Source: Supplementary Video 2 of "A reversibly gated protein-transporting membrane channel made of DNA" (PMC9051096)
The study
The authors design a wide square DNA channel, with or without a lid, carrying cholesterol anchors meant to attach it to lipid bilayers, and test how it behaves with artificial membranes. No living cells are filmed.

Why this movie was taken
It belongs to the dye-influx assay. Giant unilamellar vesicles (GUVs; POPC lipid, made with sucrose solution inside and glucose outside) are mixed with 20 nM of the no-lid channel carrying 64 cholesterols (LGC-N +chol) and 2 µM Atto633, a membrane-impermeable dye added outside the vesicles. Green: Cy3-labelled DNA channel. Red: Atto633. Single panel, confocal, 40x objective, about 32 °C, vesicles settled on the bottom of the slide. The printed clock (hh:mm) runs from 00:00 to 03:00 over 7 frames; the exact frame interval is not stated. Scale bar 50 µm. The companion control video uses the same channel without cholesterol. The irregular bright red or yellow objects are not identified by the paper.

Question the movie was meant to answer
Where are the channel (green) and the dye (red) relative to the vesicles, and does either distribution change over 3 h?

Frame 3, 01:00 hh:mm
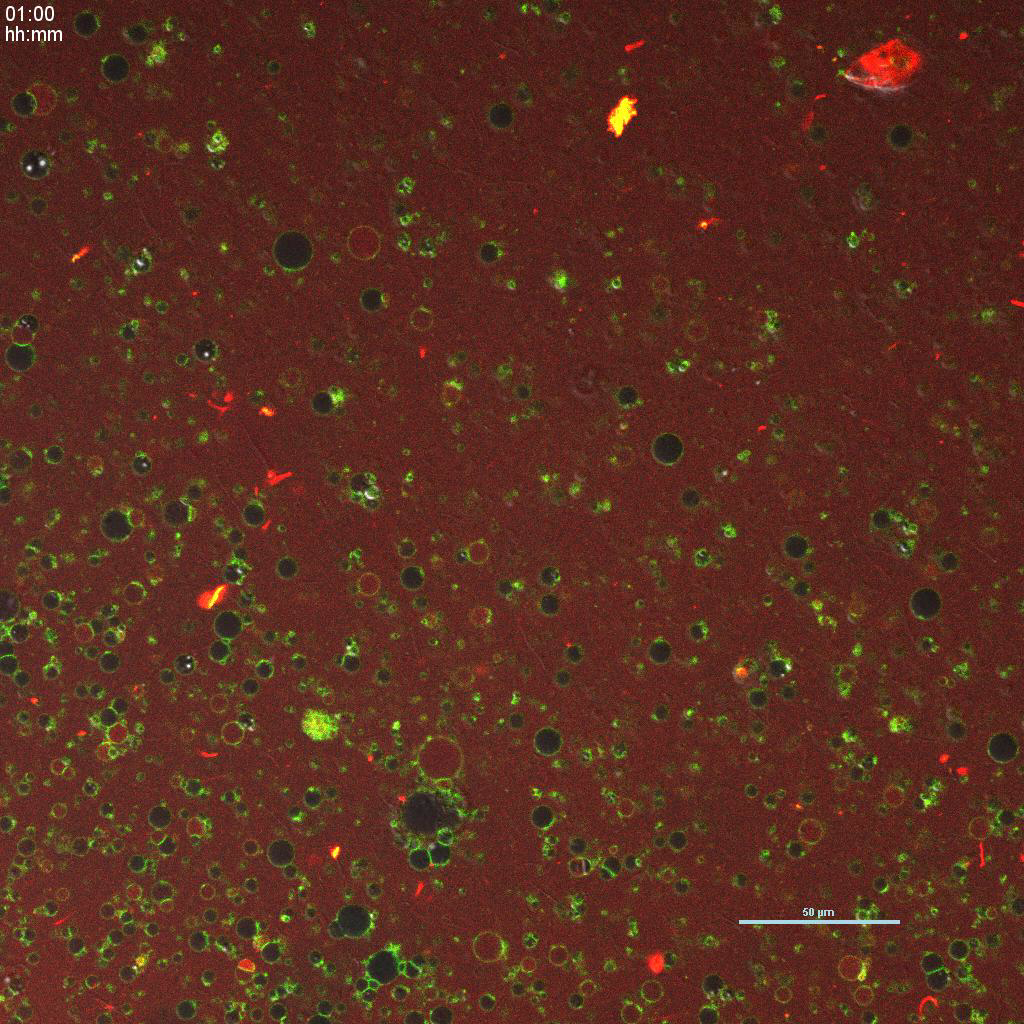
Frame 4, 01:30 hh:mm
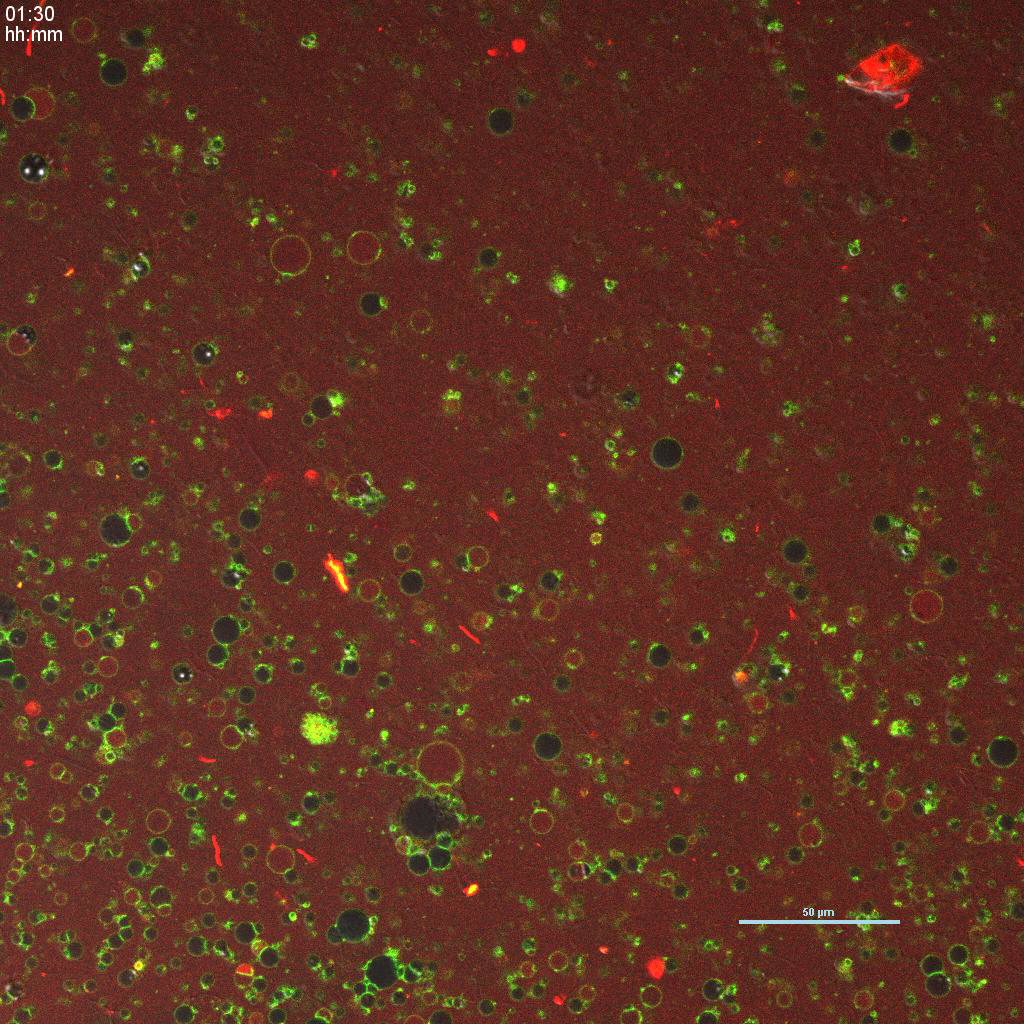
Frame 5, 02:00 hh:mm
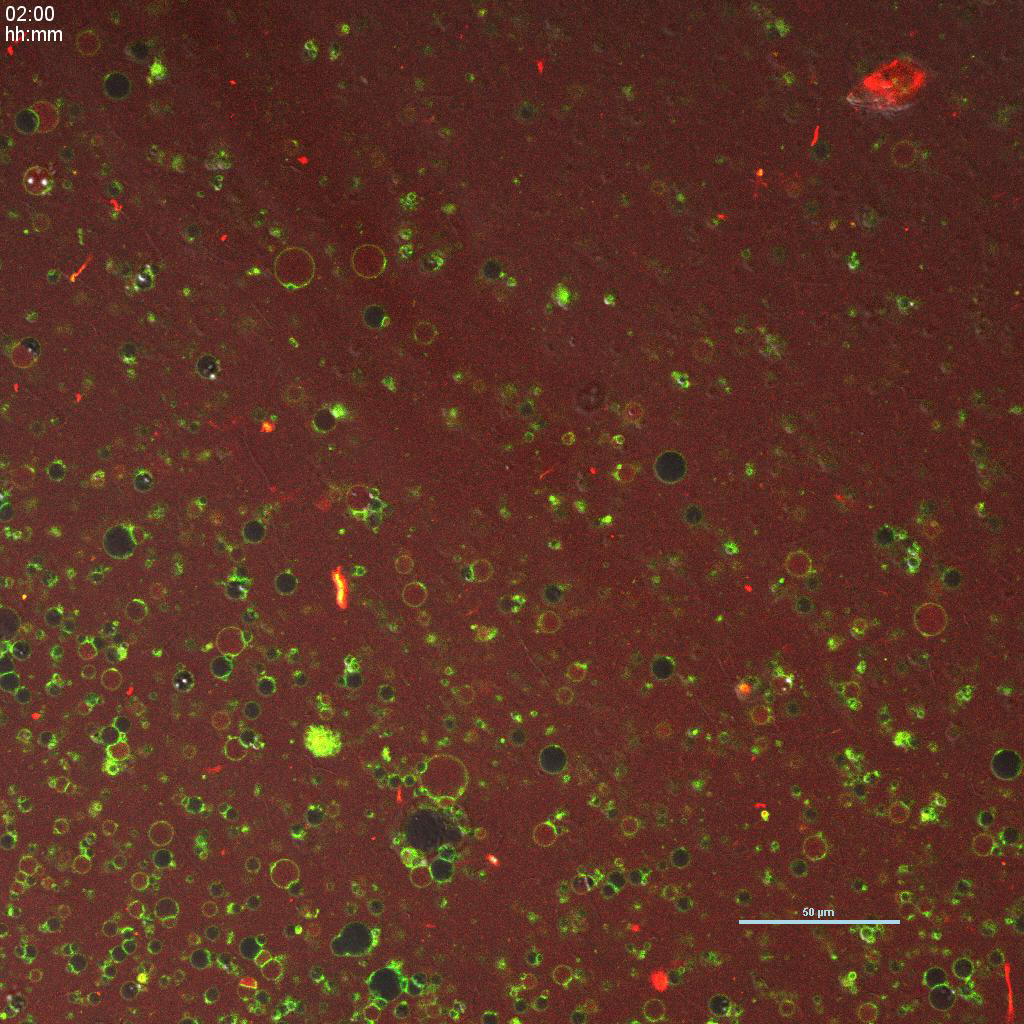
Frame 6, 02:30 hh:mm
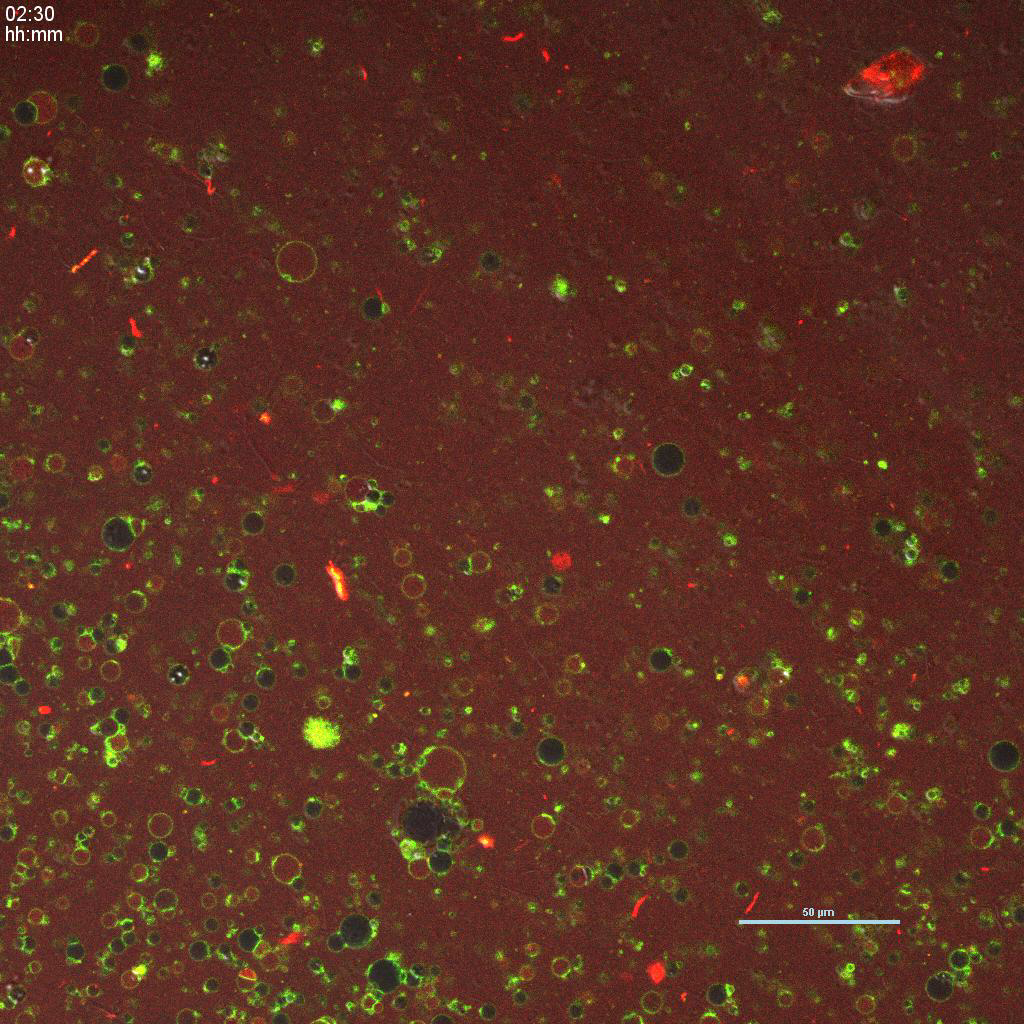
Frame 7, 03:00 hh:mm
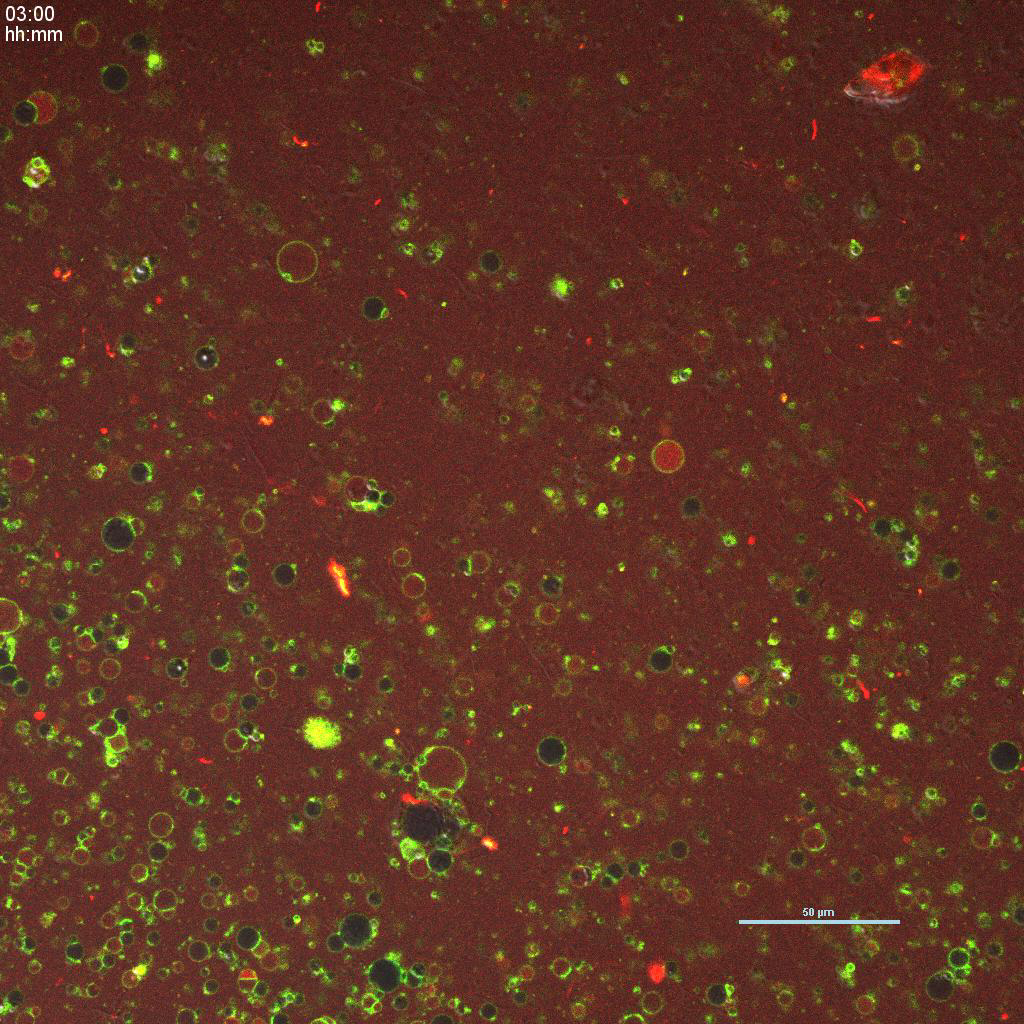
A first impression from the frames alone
Cy3 outlines of some vesicles seem to strengthen after they fill with dye. Frames: just after filling, the vesicle beside the clump and the upper vesicle have thin, orange-tinged rims. Over the next 1-2 h the rims become thicker and more yellow-green, and the coating around the filled lumen in the left chain also brightens. The notes report roughly steady rims on vesicles that stay sealed, so the gain may be specific to permeabilised membranes. Inference: channels may reach and coat the inner leaflet, or the first insertion may recruit more channels. An intact origami channel is unlikely to pass through another channel's lumen. Inner-leaflet coating would therefore favour a transient larger opening, which bears on the insertion-versus-rupture question left open in the notes. Focus change and growing aggregates are the main alternatives.

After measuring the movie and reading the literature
DNA channel coat thickens on dye-filled vesicles
In this one movie, 16 of 18 measurable vesicles went on gaining fluorescent DNA channel on their outline after letting dye in, while sealed neighbours hardly changed, but in a second movie with the same type of channel sealed vesicles gained just as much, so the effect is not shown to be a mark of a leaky membrane.

What failed first. The gain on filled vesicles does not repeat as a filled-only effect in the same type of channel (SV8, sealed and filled large vesicles change equally, p=0.36). No test of leaflet, channel number or tension can be run on these files.

What is seen. In SV2, vesicles that let dye in gain Cy3 channel on their outline afterwards. Of 18 vesicles that could be followed, 16 rose; net rim went from 12.7 before filling to 16.5 at filling and 22.8 at last sight, using only the dimmest half of each outline to avoid stuck aggregates, while 25 sealed vesicles stayed nearly flat. Against matched sealed vesicles all 18 did better (+5.7 versus +0.5). Single sealed vesicles fluctuate by about as much, so this is a group effect in one field. Two named vesicles show it well; one had already begun to brighten before filling, and the left-chain example is an aggregate. Peak and integrated signal rise together, red excess hardly changes, and lost tracks are vesicles that vanished. The step at filling may be partly optical; the later rise is firmer.

What it means is open. With the closed-lid channel, 22 of 24 outlines strengthen although no tracked vesicle fills. With the open-lid channel only 4 of 7 filled vesicles gain more than sealed ones, and those vesicles were already gaining more before they filled. These movies differ in lid, dye, label or temperature, so they do not erase the SV2 result, but slow coating clearly needs no leak.

Inner-leaflet coating is not shown and not excluded. Lumen green in SV2 rises after filling in 16 of 22 (p=0.02), somewhat more than rim glare would predict. In SV8, however, filled lumens mostly stay nearly as dark in the channel colour as sealed ones, with three exceptions.

I favour ongoing adsorption of cholesterol-bearing DNA, with filling lifting some limit in this sample (about 50%, inferred); inner-leaflet access about 20%, an optical or height change about 15%, recruitment about 10%.

The paper pictures the effect without measuring it: an outline that is brighter once the vesicle is filled (Fig. 2d and Supplementary Fig. 11). Supplementary Figs 13-14 were read only as captions. The nearest paper opened, PMC12447502, shows short cholesterol-DNA flipping to the inner leaflet through defects. What is left as new is only the post-filling timing with an origami channel, in one movie.

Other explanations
1. Inner-leaflet coating through a larger opening, about 20%, untested directly.
For: net rim nearly doubles, 12.7 to 22.8. Lumen green rises after filling by 2.7 versus 0.1 in sealed vesicles, 16/22, p=0.02, from 3.6 before to 8.2 three frames later, outside about 11. The sealed-vesicle relation of lumen to rim (slope 0.14) predicts roughly 1-1.5 units of glare for this rim gain, so glare may not be all of it (inference).
Against: in SV8 median lumen channel colour of 8 large filled vesicles ends at 10.9 versus 8.9 in sealed, outside about 36. Exceptions in a check: one lumen jumped from 7 to 33-37 at filling and two crept up to 18 and 23. In SV5 large lumens jump with the dye to about half of outside and then change little, which fits bleed-through; two small ones reach 0.9 of outside.

2. First insertion recruits more channels, about 10%. Fits the SV2 timing; SV8 slopes do not differ.

3. Optical or height change after sucrose exchange, about 15%. Could explain part of the step. Against: peak and integral rise together, radii stable within a bounded fit, rise continues after the dye has equilibrated. No z-stack.

4. Growing attached aggregates, about 5%. Real for some vesicles, but the gain survives in the dimmest half of the outline and in 11 isolated vesicles.

5. Bleed-through, gain, tracking loss: disfavoured.

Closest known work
Nearest: PMC12447502 (opened, passages): cholesterol-tagged single-stranded DNA moves to the inner leaflet of giant vesicles through transient defects, shown by reporter rings and DNase. Same: cholesterol DNA, giant vesicles, defect route. Differs: short strands, tens of seconds, and a 960 Da dye stays inside. Left as new: only the timing seen in SV2, outline gain over 1-2 h after dye entry with a large origami channel, in one movie.

PMC5906680 (opened, passages): small cholesterol DNA pore tethers, inserts, clusters and reshapes membranes. Differs: supported membranes, no filling-aligned rim measure.

PMC11790494 (opened, passages): DNA nanorafts with OmpF form large channels, GFP enters after shape recovery. Differs: no rim gain after filling in the passages read.

PMC5036142 (not opened, abstract): large DNA channel with many hydrophobic anchors. PMC11292251 (not opened, abstract): arginine peptide enters bacterial cells after membrane damage; conceptually similar.

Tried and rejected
Left-chain example as rim gain: rejected, aggregate. Bleed-through from Atto633: red rim excess nearly flat. Selective loss of fading rims: lost vesicles had vanished. Brighter rims predicting filling: not in SV2, p=0.25; in SV8 future fillers do start brighter, 14.2 versus 10.0, p=0.002, a different claim. SV5 fillers also gain more before filling than sealed, +15.5 versus +7.4, so gain there precedes filling, against a strictly post-filling effect. The first SV8 analysis crashed (frame shift early in the movie) and was rerun from 01:00.

